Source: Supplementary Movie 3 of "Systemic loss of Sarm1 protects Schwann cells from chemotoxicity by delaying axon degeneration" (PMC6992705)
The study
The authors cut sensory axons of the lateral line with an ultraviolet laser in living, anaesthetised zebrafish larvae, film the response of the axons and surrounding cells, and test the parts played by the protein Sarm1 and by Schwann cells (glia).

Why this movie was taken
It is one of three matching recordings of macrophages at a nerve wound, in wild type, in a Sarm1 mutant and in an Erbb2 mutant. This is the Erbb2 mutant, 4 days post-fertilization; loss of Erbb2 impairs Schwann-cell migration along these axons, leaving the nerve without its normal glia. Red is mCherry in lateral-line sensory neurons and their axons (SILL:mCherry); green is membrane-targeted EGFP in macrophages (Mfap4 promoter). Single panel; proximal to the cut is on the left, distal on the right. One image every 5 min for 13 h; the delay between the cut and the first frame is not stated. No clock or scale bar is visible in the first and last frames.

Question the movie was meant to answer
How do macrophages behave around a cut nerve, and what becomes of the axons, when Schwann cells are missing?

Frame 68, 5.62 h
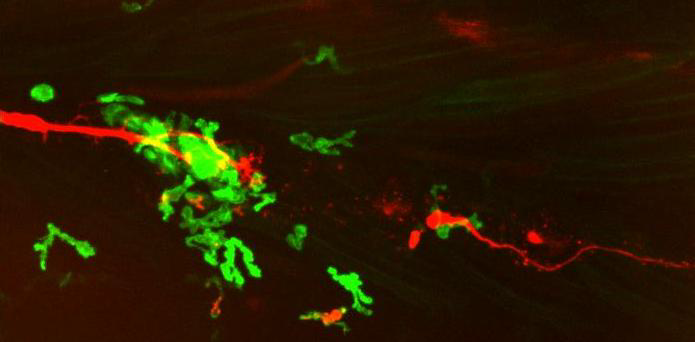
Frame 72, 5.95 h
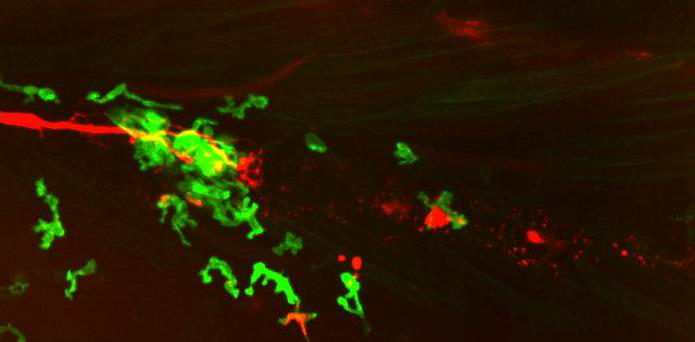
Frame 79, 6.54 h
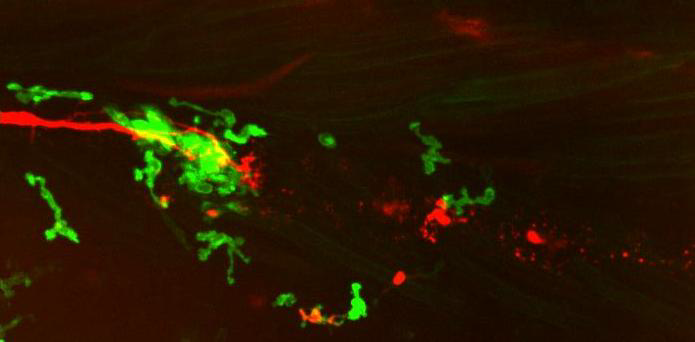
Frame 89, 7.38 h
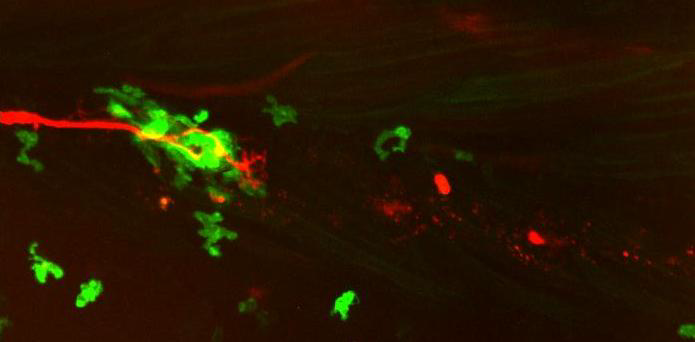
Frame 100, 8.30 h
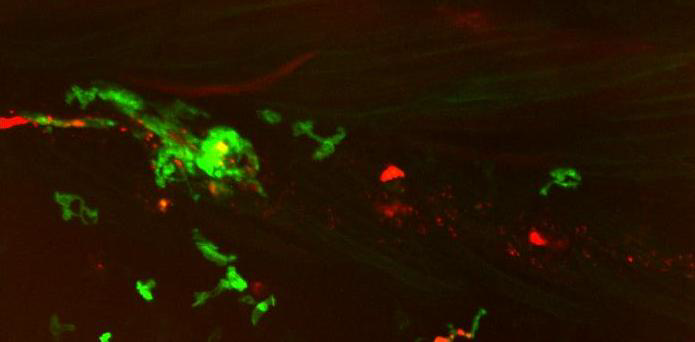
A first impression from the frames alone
A motile carrier with little visible EGFP collects, packs and transports the distal remnant. Seen: the shed axon piece travels away, returns to the bulb remains, which are packed into one smooth body by frame 89; the load then moves proximally, turns back, splits, rejoins and travels along the old track. Faint EGFP-positive processes trail it around frames 73-79. Inference: a cell is carrying it, perhaps a weakly expressing macrophage or a neutrophil. If this is common, counting bright Mfap4-positive cells alone underestimates clearance and misassigns who does it.

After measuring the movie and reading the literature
Faint phagocyte packs and carries severed-axon debris
In one glia-poor fish, a very faintly labelled roaming cell appears to gather the end of a cut nerve fibre into a lump and carry it back and forth for hours, so counting only brightly labelled macrophages would miss it.

What cannot be tested comes first: this material has no neutrophil marker, no second macrophage marker, no ubiquitous membrane label and no second Erbb2 recording. Cell type, engulfment and dependence on glia are therefore inference.

What is seen is one body in one fish. In this Erbb2 mutant a round piece leaves the tip of the distal bulb at frame 67, wanders, returns, and is gone as a separate body at frame 82; the bulb is then reworked into two bodies and one smooth body by frame 89. The body travels for the rest of the movie. Its nearest-link path covers 1,336 pixels for a net shift of 110, with a median step of 16.6, while a stationary red remnant moved 0.7 pixels per frame. Drift is excluded. Identity is uncertain at frames 129-134, where two bodies become one, and red area is not conserved there.

Faint thin EGFP processes extend from it. In 39 frames, with bright cells and red masked, surrounding green peaks at 13 grey levels against 6.1 in 209 random annuli and 7.8 in 24 around the stationary remnant. The frames are not independent, and a simple presence cutoff did not separate carrier from remnant (38 of 39 versus 83%). Green inside the body may be partly bleed-through.

Which cell? A dim macrophage is favoured, not proven. A dim, cargo-free object crossed the field at about 25 pixels per frame. Moving green objects span very dim to bright without an empty bin, although that pool repeats cells and does not show a single population. In wild type a dim branched cell carries small red specks. Neutrophil leak remains open.

A large dim-carried load was found in 0 of 2 other movies, but the Sarm1 stump does not degenerate, so this neither sets a frequency nor ties the event to glia.

The source paper says macrophages did not appear to degrade the distal axon and suggests other phagocytes, possibly neutrophils. Fig. 2, which plots this experiment, gives counts, times and sizes only. That the contrast may partly reflect reporter brightness is my inference.

The nearest paper opened shows leukocytes contacting lateral-line axons more without glia (PMC3780720); another shows macrophages loaded with sensory-neuron mCherry (PMC4109997). This is a vivid new case of a known kind. What is left is one tracked remnant and a caution about scoring phagocytes by bright reporter alone.

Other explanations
1. Neutrophil with weak reporter leak, about 25%. For: fast, direction-changing movement; the source proposes neutrophils; lysC-labelled leukocytes contact axons more without glia (PMC3780720). Against: EGFP-positive processes. No neutrophil marker, and speed does not decide.
2. Other motile skin cell, for example metaphocyte-like, about 8%. For: amoeboid, skin location (PMC7237208, abstract only, mpeg1 reporter). Against: no evidence of Mfap4 activity or debris packing.
3. Epidermal keratinocyte or residual Schwann cell, about 2%. Against: 1,336 px of back-and-forth travel.
4. Bright macrophages pushing the load, with green as bleed-through, about 4%. For: bright cells touch the bulb (f66-80) and lie against the body at f115, f135, f138; clipped red. Against: the body is seen travelling with none adjacent in many frames, though contact frames were not counted; processes lie outside the red mask.
5. Drift or tracking mix-up, about 1% for the motion as a whole; identity through f129-134 is uncertain.

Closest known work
Nearest opened: PMC3780720: larval lateral-line axotomy; lysC leukocytes contact degenerating axons more without glia; leukocyte loss prolongs clearance. Left as new: one tracked distal remnant packed and carried by a cell dim for Mfap4.
PMC4109997 (opened): motile cells loaded with sensory-neuron mCherry, co-labelled with mpeg1:GFP, in 4-dpf zebrafish; neutrophils activated but not accumulated. Same kind of red-loaded phagocyte; differs in chemical ablation, cranial nerves, and no dim-reporter issue.
PMC4457030 (opened): Schwann cells clear distal fragments; Erbb2 mutants lack them.
PMC4596833 (opened): mfap4 described as macrophage-specific and stable in infection; the passages read say nothing on dim cells.
Abstracts only: PMC10110399, PMC7237208.

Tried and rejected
Ring-maximum green was contaminated by neighbouring cells and compression; replaced by masked, time-subtracted annuli. Core green rejected as proof because red is clipped. Bulb-tip green before detachment (f63-64, 28-31 versus about 15) hints at earlier engulfment, but red also rose there. Speed rejected as a neutrophil test. Another red body near (265,305) is almost still and without green from about f117 after bright macrophages handle it; not pursued. No absolute speeds, for want of a scale.

